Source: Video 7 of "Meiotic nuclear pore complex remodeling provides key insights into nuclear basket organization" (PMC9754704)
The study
The authors film fluorescently tagged nuclear pore proteins in living Saccharomyces cerevisiae (SK1 strains) going through meiosis and gamete formation, and use mutants to test what controls where the nuclear basket proteins sit. The basket is the part of the pore on the nuclear side.

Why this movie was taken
Nup60 is a basket protein. Its N-terminal region includes a lipid-binding amphipathic helix that binds the inner nuclear membrane. This cell carries Nup60ΔAH-GFP (residues 2-47 deleted) and the histone Htb1-mCherry, which marks chromatin (strain UB25731). Left panel: merge, with Nup60ΔAH-GFP in green and Htb1-mCherry in magenta. Right panel: a single channel in grey, not labelled, apparently the GFP. Widefield maximum projections over 8 µm, in sporulation medium at 30 °C. The caption gives one image every 15 min; no clock is printed, and some measurements of this strain in the paper use shorter steps, so the interval is not fully certain. Scale bar 2 µm.

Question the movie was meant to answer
Where is Nup60 without this N-terminal region found in the nucleus over the course of meiosis and gamete formation, and does its location change?

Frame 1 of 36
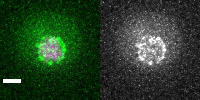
The nucleus has not yet divided, and Nup60ΔAH is still at its envelope. The GFP signal forms a beaded rim around a single mass of Htb1-marked chromatin about 3 µm across. Spots that seem to lie over the chromatin are probably pores on the upper and lower surfaces, flattened into view by the projection. Each bead probably represents one or several pores. The cell is therefore before the first division, probably in prophase I, although one frame cannot exclude an earlier stage.

Budding yeast keeps its nuclear envelope through both meiotic divisions, so pores must be managed while one nucleus becomes four. In other work, Nup60 anchors basket partners such as Nup2 and Mlp1 to the pore. Meiotic studies show that many core pore proteins are left outside the gamete nuclei and destroyed, whereas basket proteins can detach and return.

Deleting residues 2-47 removes Nup60's membrane-binding helix. The rim signal shows that the helix is not essential for envelope localization at this stage; other Nup60 contacts with the pore probably suffice. The test is whether these contacts still hold, or can be re-formed, as the divisions proceed. The weak haze in the surrounding cell may be autofluorescence or unbound protein.

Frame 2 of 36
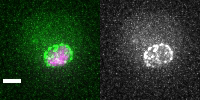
The nucleus is still undivided and has kept Nup60ΔAH on its envelope, so the pore contacts that hold it without the helix have lasted across this interval. The beads still trace most of the rim and have not dispersed into the nucleoplasm. They are sparser along the side where Htb1 is brightest, but one frame cannot show whether pores are redistributing there.

The nucleus has shifted by just over 1 µm and changed from nearly round to a slightly flattened oval. In other work, actin-driven pulling on telomeres through the envelope moves and deforms prophase I nuclei (PMC8656277); that could be happening here, though rotation or cell drift could look the same. The oval is too short to suggest anaphase I elongation.

Htb1 is now stronger and concentrated toward one side. This may reflect chromatin compaction or an off-centre nucleolus, which is poor in histone signal, but a focus change could contribute. Prophase I remains the likeliest stage.

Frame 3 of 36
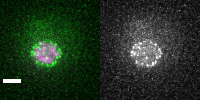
The nucleus remains undivided, and Nup60ΔAH still sits in beads around its envelope. The side that lacked beads next to the brightest Htb1 is now lined with them, so the earlier gap was not a lasting exclusion of pores from that region. Rotation of the nucleus, pores moving within the membrane, or a focus change could each have closed it.

The nucleus has moved by a little over 1 µm and become rounder again, so the flattening was reversible and not the start of spindle-driven elongation. Repeated shifts with recoverable shape changes fit the telomere-led motion of prophase I, although whole-cell drift cannot be excluded. Htb1 is patchy within one mass, with no sign of segregation.

The rim beads look more separate and somewhat dimmer, with faint GFP between them over the chromatin. That could be early loss of Nup60ΔAH into the nucleoplasm, but pores on the upper and lower surfaces or defocus would look similar, so release is not established.

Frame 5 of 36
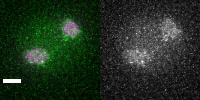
The cell has segregated its chromosomes in meiosis I: the single chromatin mass has become two smaller Htb1 masses, with centres nearly 5 µm apart. In budding yeast the nuclear envelope stays continuous until four nuclei form (PMC6711709), so these are probably two lobes of one nucleus joined by a thin neck that is not visible here.

Much of Nup60ΔAH has left the envelope for the nucleoplasm. GFP is now strongest over the middle of each chromatin mass and falls off toward its edge, the reverse of the earlier rim. Signal over the chromatin has held up while edge signal fell, so bleaching alone cannot explain the change. Loosening began while chromatin was still one mass, when the rim was already thinning and patchy. GFP spots then lay along a line beyond the chromatin; the paper's cells with intact Nup60 or the core pore protein Pom34 put out similar beaded strands before anaphase I, so this was probably a pore-bearing envelope extension.

In the paper's cell with intact Nup60, the rim also weakens at anaphase I but is beaded again 5-10 min later, so some release is normal here. It could follow phosphorylation of Nup60 by division kinases such as Cdc5 (Polo), weakening its remaining pore contacts; that is a guess. The next test is whether the mutant protein regains the rim.

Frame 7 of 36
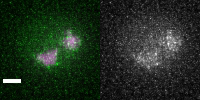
The two chromatin lobes have drawn back toward each other after meiosis I, with their centres now about 3 µm apart instead of nearly 5. This probably reflects disassembly of the anaphase I spindle, which had held them apart, inside an envelope that in other work stays continuous between the divisions (PMC6711709). The paper's cells with intact Nup60 or Pom34 show the same approach, with a labelled envelope neck between the lobes, so rotation of the pair is an unlikely sole cause. No second division is visible.

Both lobes have also lost their rounded outlines. One briefly extended an Htb1-containing tail toward its sister and is now angular, while the other has a small outward bump. The tail is probably chromatin trailing into the neck. The corners might mark pulling by newly forming meiosis II spindles, but spindle poles are unlabelled.

Nup60ΔAH has not returned to the envelope. GFP is still strongest over the middle of the chromatin, a short rim along one lobe did not persist, and only a few spots lie at or just beyond the edges. Intact Nup60 regains a beaded rim within about 10 min of anaphase I in the paper's comparison cell, whereas the mutant has not after two frames (30 min at the stated interval). The helix may therefore already matter for rebinding between the two divisions.

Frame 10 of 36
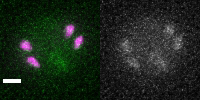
The cell has completed meiosis II, so the two chromatin lobes of three frames ago are now four separate nuclei. Four Htb1 lobes first stretched outward from a shared central region, then lost their inward tails and shortened into compact masses about 1.5 µm long and 1 µm wide. This supports the earlier guess that the angular lobes were being shaped by meiosis II spindles. Over the last frame Htb1 brightened by about half while its area shrank by a third, leaving the total per nucleus nearly unchanged, so chromatin is being packed into less space.

Nup60ΔAH has split between locations. Faint, diffuse GFP covers all four nuclei, without beaded rims, so some protein is inherited but clear pore rebinding is not evident; nuclei this small would make a rim hard to resolve. A second pool was left between the lobes, initially with some Htb1, and persists, weaker, as largely chromatin-free haze. In other work, an uninherited nuclear compartment collects core pore proteins and other discarded nuclear material there, and basket proteins visit it briefly during anaphase II (PMC6711709). This pool is therefore probably mutant Nup60 still in that compartment, although unbound cytoplasmic protein or autofluorescence could contribute.

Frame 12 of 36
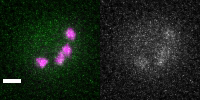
The four gamete nuclei are being repositioned after meiosis II. They moved only modestly at first, then regrouped into an arc along one side of the cell, two of them touching or overlapping in projection. The widest spacing between nuclei fell from almost 6 to about 4.5 µm. Disassembly of the meiosis II spindles probably freed them to move within forming prospores, but rotation of the whole cell could produce much of this arrangement. Individual nuclei cannot be matched confidently across the larger move.

Nup60ΔAH remains as weak, diffuse GFP over the Htb1-marked nuclei, without convincing rims. Its inheritance therefore continues without visible pore rebinding so far, although rims would be hard to resolve in nuclei this small and dim.

The pool left between the nuclei was weaker but still present one frame earlier and is no longer distinct. In the paper's cell with intact Nup60, the same pool also fades, over about 25 min, while a pool of the core pore protein Pom34 stays. That fits Nup60ΔAH leaving the discarded pores rather than the compartment being destroyed, which in other work happens only several hours after the divisions (PMC6711709). GFP over the nuclei does not rise as the pool fades, so its destination is unknown, and nuclei now lie near its former position and could mask a remnant.

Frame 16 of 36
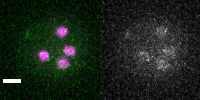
The four gamete nuclei are settling into compact, rounded bodies after meiosis II. In the first half of this interval they were still angular, and one carried a short Htb1 protrusion that was then lost. All four are now about 1.3 µm across, and the touching pair has separated. They have gathered from an arc into a tighter cluster, with the widest spacing down from about 4.5 to 3.5 µm. Loss of spindle forces and enclosure in prospore membranes probably explain this, though neither is labelled and cell rotation could contribute.

Nup60ΔAH now stands out slightly better over each nucleus, consistent with retention or renewed import, but most of it remains diffuse. A few spots lie at nuclear edges, and one nucleus has a partial arc of GFP along its margin. This could be early rebinding at pores, but such spots have come and go between frames, so lasting recovery without the helix is not shown. In other work, intact basket proteins largely return to the new nuclei within 30 min of anaphase II (PMC6711709); the mutant is well past that, at over 1.5 h by the stated interval.

The central pool left by meiosis II has not reappeared. A nucleus now sits near its former position, so masking of a weak remnant is still possible.

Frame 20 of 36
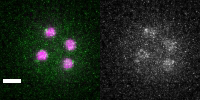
The gamete nuclei are spreading into a more even arrangement while Nup60ΔAH remains inside them without a lasting rim. The closest pair has moved from about 1.5 to 2.1 µm apart over several small steps, and the four Htb1 masses now form an open quadrilateral. Growing, separating prospores probably carry them apart, although tetrad rotation could change the projected spacing. One nucleus briefly elongated, then rounded again; all remain about 1.3 µm across, with no sign of further division.

GFP persists over every nucleus, so the mutant protein is retained or replenished. Bright spots recur at nuclear margins, but they change position and none becomes a stable arc. On average the nuclear centre is still clearly brighter than the margin, about ten frames after meiosis II (2.5 h at the stated interval). In the paper's cell with intact Nup60, margins of equally small nuclei outshine centres about 40 min after anaphase II, so a rim could have been resolved here and rebinding without the helix looks inefficient.

The gap between the nuclei is now open and holds no distinct GFP pool, so Nup60ΔAH has left that site and is not merely hidden behind a nucleus.

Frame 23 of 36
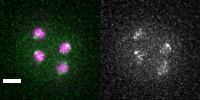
Nup60ΔAH appears to be starting a late, partial return to the gamete nuclear envelopes. GFP over the nuclei has changed from mostly diffuse to clumped. By the last two frames three nuclei carry foci at or near their edges that stand well above the haze, while the fourth brightened briefly and then kept only weak edge spots. Earlier spots came and went on single nuclei, so the near-simultaneous change in at least three makes chance flicker less likely. Other pore contacts can therefore probably recapture the protein without the helix, but slowly, about 13 frames after meiosis II (just over 3 h at the stated interval).

Recovery is incomplete: the foci change sides between frames and leave most of each margin unlabelled. Nuclear rotation or pore movement could shift them, and binding may be transient. Few or clustered pores, not just weak binding, could also explain the patchiness.

The nuclei stay about 1.3 µm across and only shift modestly, so neither division nor shrinkage accounts for the clumping. Total GFP over the four has risen by about 15% in this interval, so import or new synthesis may be adding protein.

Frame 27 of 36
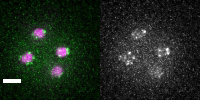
Nup60ΔAH is consolidating its return to the gamete nuclear envelopes, strengthening the earlier case for late rebinding. Three nuclei now carry discrete GFP beads, several just outside the Htb1 chromatin, where envelope pores should lie, and their margins have become about as bright as their centres. One first showed a partial ring midway through, then an outer arc with spots opposite; another is now surrounded by separate beads.

The arrangements still change between frames, probably through nuclear rotation and pore movement, but foci persist on these three nuclei. Basket contacts outside the deleted region, perhaps freed of inhibitory phosphorylation, could recapture the protein, or newly built pores could supply more binding sites. The lag after meiosis II is now roughly four hours at the stated interval, against about 30 min for intact basket proteins in other work (PMC6711709). The helix therefore probably speeds return rather than being absolutely required.

The fourth nucleus remains mostly diffuse, with weak edge spots. Its Htb1 is also dimmer, so poor focus may hide binding. One nucleus has moved outward by about 1.4 µm, consistent with prospore rearrangement or tetrad rotation.

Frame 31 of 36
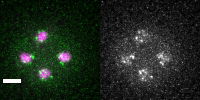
All four gamete nuclei now hold Nup60ΔAH in discrete foci, so late recapture without the helix extends to the whole tetrad. The fourth nucleus, mostly diffuse before, first showed an edge patch, then several beads and a spot just outside its chromatin. Its Htb1 is still somewhat dim for most of the interval, so it may have rebound the protein later or simply come into better focus.

Recovery remains partial. The foci rearrange between frames, one nucleus became mostly diffuse again midway before regaining beads, and none has a continuous rim, about 21 frames after meiosis II (just over 5 h at the stated interval). Few or clustered pores, weak binding and rotation of the nuclei could all contribute. Some foci sit slightly off the Htb1 mass, perhaps where histone-poor nucleolus separates chromatin from envelope; motion between channel exposures could also do this.

The fourth nucleus moved about 1.3 µm, leaving the four more evenly spaced, consistent with packing of prospores or tetrad rotation.

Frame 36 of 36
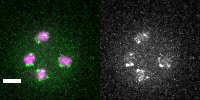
Nup60ΔAH holds its late, partial return to the envelope in the gamete nuclei, and the return becomes clearer in places. One nucleus has carried GFP mainly at its margin for four frames and ends with bright foci at opposite edges and little between them, as expected for envelope-bound rather than nucleoplasmic protein. Its neighbour across the tetrad keeps a patchy arc just outside its Htb1 chromatin through the last three frames, steadier than earlier foci. The other two still fluctuate; in one, GFP gathers over the chromatin before an edge spot returns.

The strongest foci are one-sided, probably because pores are few or clustered, or because nucleolus separates chromatin from envelope there; aggregates of mutant protein cannot be excluded. The nuclei barely move and stay about 1.3 µm across, so packing seems largely settled.

Overall, Nup60 without its helix occupied the rim before division, spread through the nuclei during the divisions, and still lacks a full rim about 26 frames after meiosis II (6.5 h at the stated interval). Total GFP over the four nuclei has risen about 1.6-fold since meiosis II ended while Htb1 brightness held steady, so import or new synthesis accompanies the return. Intact basket proteins largely return within 30 min (PMC6711709), so remaining contacts allow only slow, incomplete recapture.

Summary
Times assume 15 min per frame; the 45 min this gives between the two anaphases matches the paper's cell with intact Nup60, filmed every 5 min. Budding yeast keeps its nuclear envelope while one nucleus becomes four, so Nup60 must find its place on each new envelope. At 0 min, Nup60ΔAH lines the undivided nucleus in a beaded rim, so its remaining pore contacts suffice there without the helix. By 1 h (frame 5), meiosis I has separated the chromatin and much of the protein has spread through both lobes, perhaps through kinase phosphorylation. Intact Nup60 also loosens then but is beaded again within about 10 min; the mutant is not. By 2 h 15 min (frame 10), meiosis II has made four nuclei. They inherit diffuse Nup60ΔAH, while a weaker pool remains between them and is indistinct by 2 h 45 min (frame 12). The gamete nuclei then round up, gather, and spread apart, probably within growing prospores. GFP stays mostly diffuse until about 5.5 h (frames 22-23), when foci appear at or near the margins, clearly on three nuclei and later on the fourth. They fluctuate but become brighter and more peripheral by 8 h 45 min (frame 36), without a complete rim.

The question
Largely answered for this cell. Nup60 lacking this region does change location: envelope rim before division (frames 1-3), mostly nucleoplasmic after meiosis I and II (frames 5-20), then partial, patchy return to gamete nuclear margins (frames 22-36). GFP at the gamete nuclear margin averages 0.5-0.7 of that at the centre in frames 10-20 and 0.65-0.95 in frames 24-36. In the paper's intact Nup60 cell it is 1.1-1.3 about 40 min after anaphase II, and other work finds basket proteins largely back within 30 min (PMC6711709). A cell with a point mutation in the lipid-binding region (I36R) behaves like the deletion, diffuse after meiosis II with late foci, so lost membrane binding is the likely cause. The helix is thus needed for prompt, complete return, but not for the starting rim. This rests on one cell of each kind filmed at different intervals. No pore marker confirms that the late foci sit at pores, and aggregates or clustered pores could look similar.

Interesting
1. Late foci often lie on one side, just outside Htb1 (frame 36). Pores may cluster there, or nucleolus may separate chromatin from envelope; aggregates are possible. The asymmetry is fairly clear, its cause unknown. Image a core pore protein and a nucleolar marker together with Nup60ΔAH.

2. A GFP pool left between the meiosis II nuclei (frames 9-11) is indistinct by frame 12 and does not reappear. Intact Nup60's pool fades similarly while Pom34's stays, and discarded pores are normally destroyed only hours later (PMC6711709). Mutant Nup60 therefore probably still detaches from discarded pores without the helix, and fails mainly at rebinding. Moderately sure of the detachment; where the protein goes is unknown, because nuclear GFP does not rise then. Photoconvert the pool and follow it, with a core pore protein in a second colour.

3. GFP over the four nuclei rises about 1.6-fold from frame 10 to frame 36 while Htb1 stays steady. Late foci may therefore need newly made or imported Nup60ΔAH, or new pores, rather than rebinding of inherited protein alone. Fairly sure of the rise, unsure of its source. Block translation after meiosis II, or separate old from new protein with a tag switch, and see whether foci still form.

